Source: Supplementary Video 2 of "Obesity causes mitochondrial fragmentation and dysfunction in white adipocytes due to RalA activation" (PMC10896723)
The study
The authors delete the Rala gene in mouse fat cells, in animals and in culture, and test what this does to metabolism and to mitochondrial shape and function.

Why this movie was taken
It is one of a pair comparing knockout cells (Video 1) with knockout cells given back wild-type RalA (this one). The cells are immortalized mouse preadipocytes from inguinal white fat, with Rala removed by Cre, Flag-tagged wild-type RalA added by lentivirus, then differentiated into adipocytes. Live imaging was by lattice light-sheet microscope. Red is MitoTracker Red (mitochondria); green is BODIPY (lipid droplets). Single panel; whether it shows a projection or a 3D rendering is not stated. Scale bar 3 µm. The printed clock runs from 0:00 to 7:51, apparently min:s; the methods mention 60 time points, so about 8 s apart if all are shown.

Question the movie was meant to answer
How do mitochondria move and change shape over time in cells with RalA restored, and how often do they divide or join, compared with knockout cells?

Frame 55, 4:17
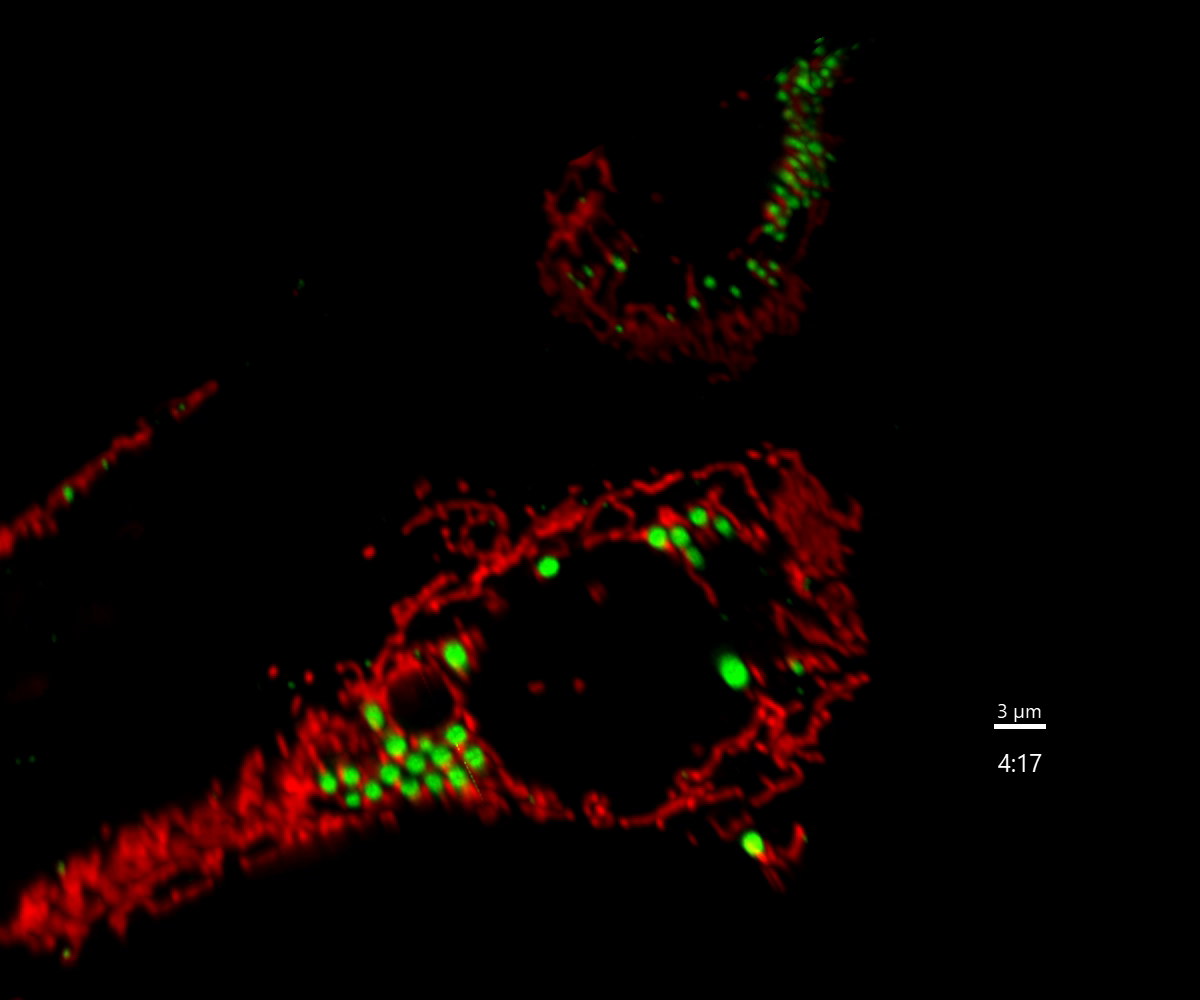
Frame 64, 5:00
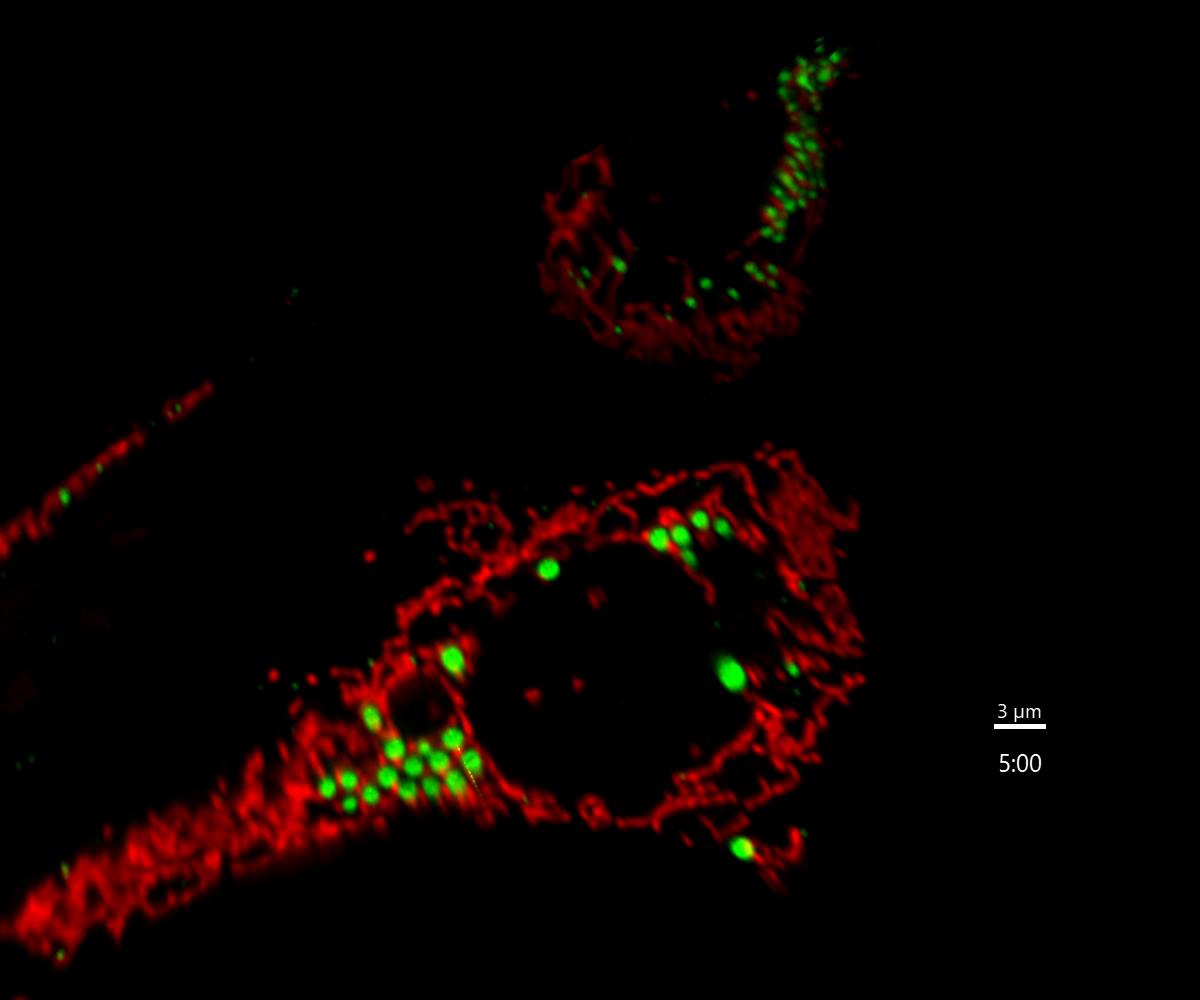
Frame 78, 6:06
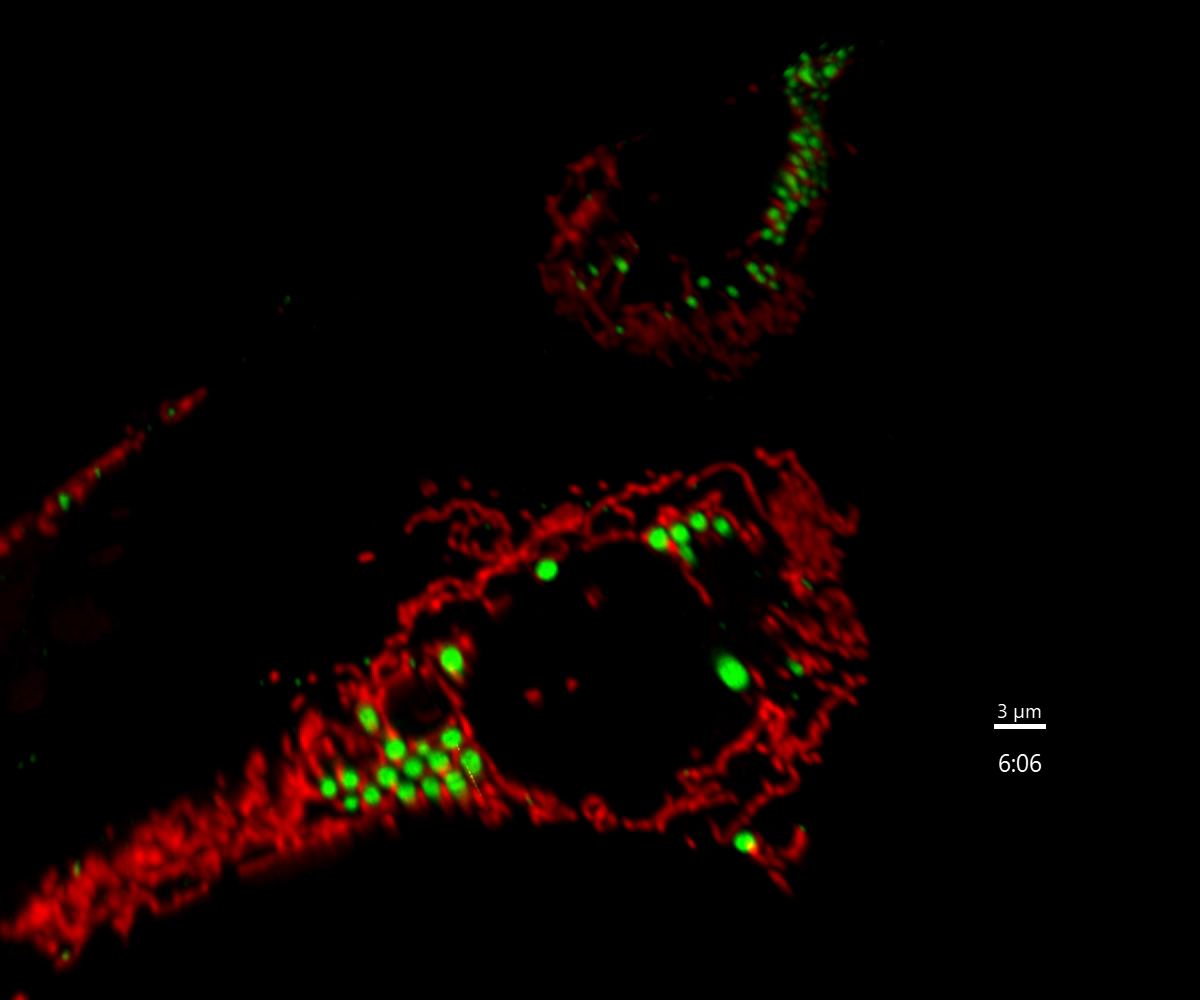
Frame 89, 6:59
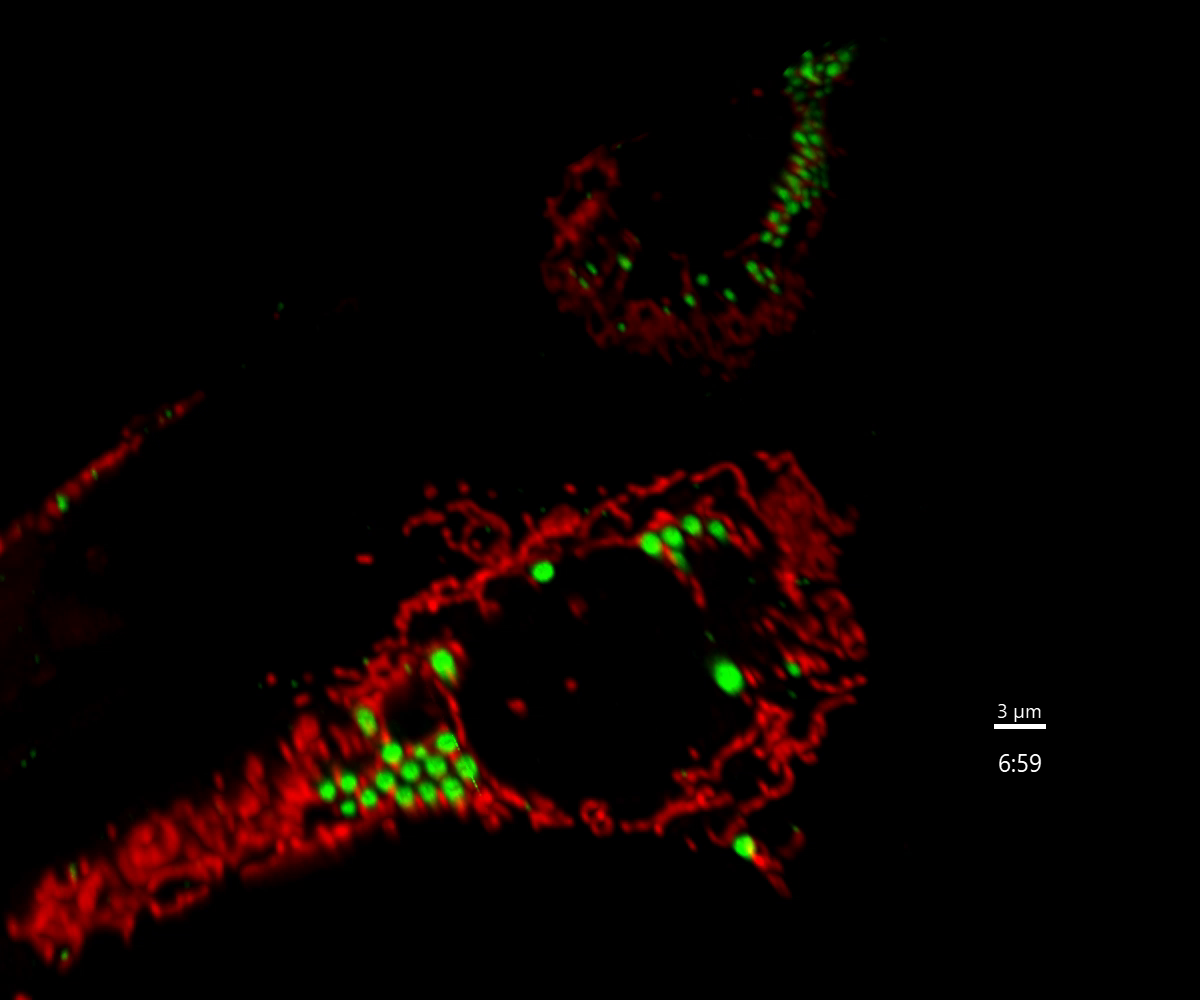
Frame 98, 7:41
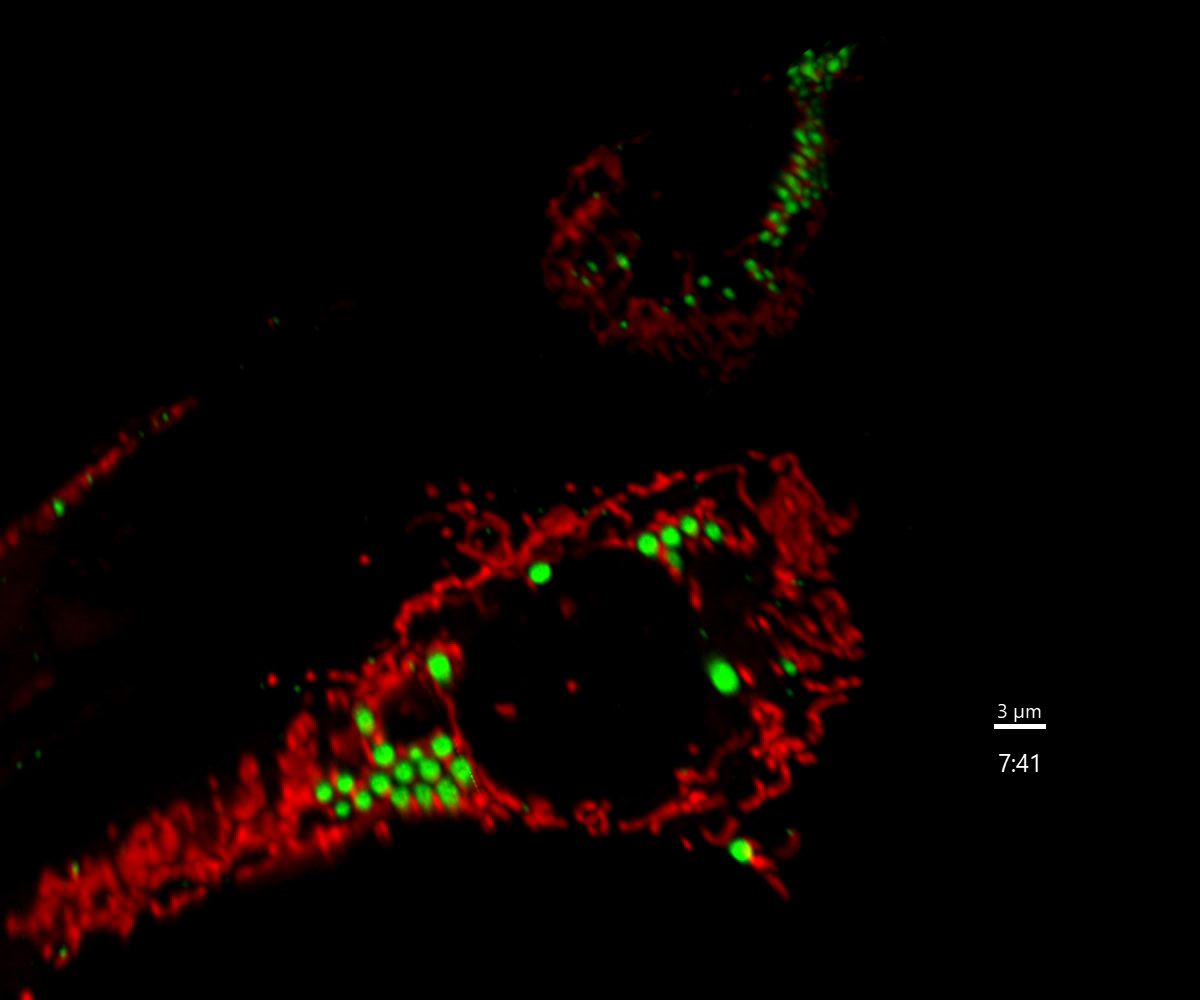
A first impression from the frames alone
Round compartment loses its smooth round outline and fills with MitoTracker signal. Seen: a dark compartment about 4 µm across is round and sharply bordered at the start. Later, most clearly after about 5:33, faint changing MitoTracker signal appears inside its outline, and by the last minute the dark area is smaller and angular. The notes report the inner signal but not the change in shape. Inference: a vacuole or large macropinosome could be deflating, neighbouring droplets could be squeezing it, or it could be a nuclear lobe leaving the imaged depth. Ral GTPases are known to act with the exocyst in membrane traffic, so a large vacuole in RalA-restored cells would be worth identifying.

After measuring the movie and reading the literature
Stained spot shifts rapidly inside dark fat-cell compartment
In one fat cell, a dark round space beside the nucleus does not clearly shrink; faint red-stained material inside its outline changes place and angle about every ten seconds from the start of the movie, far faster than the mitochondria around it, which could mean a loose body in a fluid-filled bubble, but depth was not available to prove it.

The first reader saw a dark round compartment beside the nucleus lose its outline and fill with MitoTracker signal, and thought of a deflating vacuole. What could not be tested comes first: the movie gives no depth and no membrane or DNA marker, and there is one such compartment, in one cell.

The two visible changes are real. Red in the core rises from 7 to 17 grey levels, mostly after frame 55, while other signals fall, and circularity drops from 0.86 to 0.71. Shrinkage is not established. The outer area changes by +6 to -8%; stricter thresholds give -12% and -36%, but count the inner signal as lost space. Flanking droplets draw together by 6-9%, so a slight squeeze is possible. The dent lies at the lower right, where a mitochondrion bulges in.

The signal does not start at frame 55. In brightened frames faint compact spots are there from the start, at a new place and angle almost every time. A spot could be isolated in 25 of 45 time points. Over 13 consecutive steps it moved a median 0.75 µm per ten seconds, against 0.06-0.09 µm for three mitochondria over the nucleus. Displacement does not grow with time, as for a body roaming within walls, but several unrelated bodies would give the same. Without any spot detection, the interior resembles itself one time point later with correlation 0.30; all 162 other patches of this movie stay at or above 0.71. In the knockout movie one patch with similar contrast falls to 0.41 and was not inspected, so such fast change may not be unique.

The reading I favour, at about even odds, is a fluid-filled vacuole with a loose MitoTracker-positive body. The main rival is mitochondria passing above or below; they would have to be much quicker than the others in view. The later brightening fits a slow change of imaged depth, since haze rises in a third cell and beside the nucleus, yet the two do not rise together step by step.

The source paper uses the videos for fission and fusion counts only. Its Fig. 6h shows unlabelled dark holes in all three genotypes, and no comparable compartment appears in the two knockout cells, so nothing here speaks about RalA. The nearest paper opened, on macrophage macropinosomes, reports far stronger shrinkage. Searches found no adipocyte vacuole with a free stained body. The raw stack would decide.

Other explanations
1. Cytoplasmic mitochondria passing over or under the compartment, seen in projection, about 30%. For: mitochondria overlie the nucleus; no depth test; flat MSD allows several bodies. Against: 3 of 3 such mitochondria move 0.06-0.09 µm per step, and 0 of 162 patches in this movie change as fast.
2. Deflating vacuole or shrinking macropinosome (first reader), about 10%. For: T35 and T50 hole areas fall 36% and 12%, circularity falls. Against: outer area +6 to -8%; macrophage macropinosomes shrink to about 20% of volume between 5 and 15 min (PMC9203271). Volume could not be measured.
3. Nuclear lobe or micronucleus leaving the imaged depth, about 10%. For: unlabelled, beside the nucleus, slab drift. Against: a strand of mitochondria separates them; moving contents not expected. No DNA label.
4. Droplets squeezing it: likely part of the outline change (polygon -6%, lower-right dent), does not explain the inner signal.
5. Noise, bleaching or display scaling, below 5%: spots reach 13-77 grey levels over local background, nucleus median is 0, and other signals fall. The dotted line across the compartment is probably a rendering seam (inference).

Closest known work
Nearest opened: PMC9203271 (passages), macrophage macropinosomes shrinking to about 20% of volume between 5 and 15 min. Same: large vacuole followed live. Different: cell type, no clear shrinkage here, stained moving material inside the outline. Left as new: a possible free MitoTracker-positive body in an adipocyte vacuole, 1 example.
PMC10896723 (opened): source, does not mention it.
PMC10312969 (searched by word): nothing.
PMC6169148 (opening only): drug-induced macropinosomes that do not overlap MitoTracker.
PMC9630563, PMC9636263, PMC7555361 (openings only): macropinosome resolution; mitophagy in white and beige adipocytes.
Jittering bodies in yeast vacuoles and swollen lysosomes are known to me from memory only; searches 34 and 38 did not return an adipocyte case.

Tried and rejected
Shrinkage by threshold: depends on level, +6 to -36%, lowest levels lose area to the inner signal; some masks leaked through gaps in the rim and were discarded. Nuclear area as drift control: 188-197 µm2 to f94, then 187, 182 and 171 as haze crosses the threshold; not used. Step-by-step link of inner signal to haze: none (rho -0.04). First hole survey failed for memory, rerun in a check. Knockout as motion control: only the ten lowest patches were listed, nine near noise, one not.

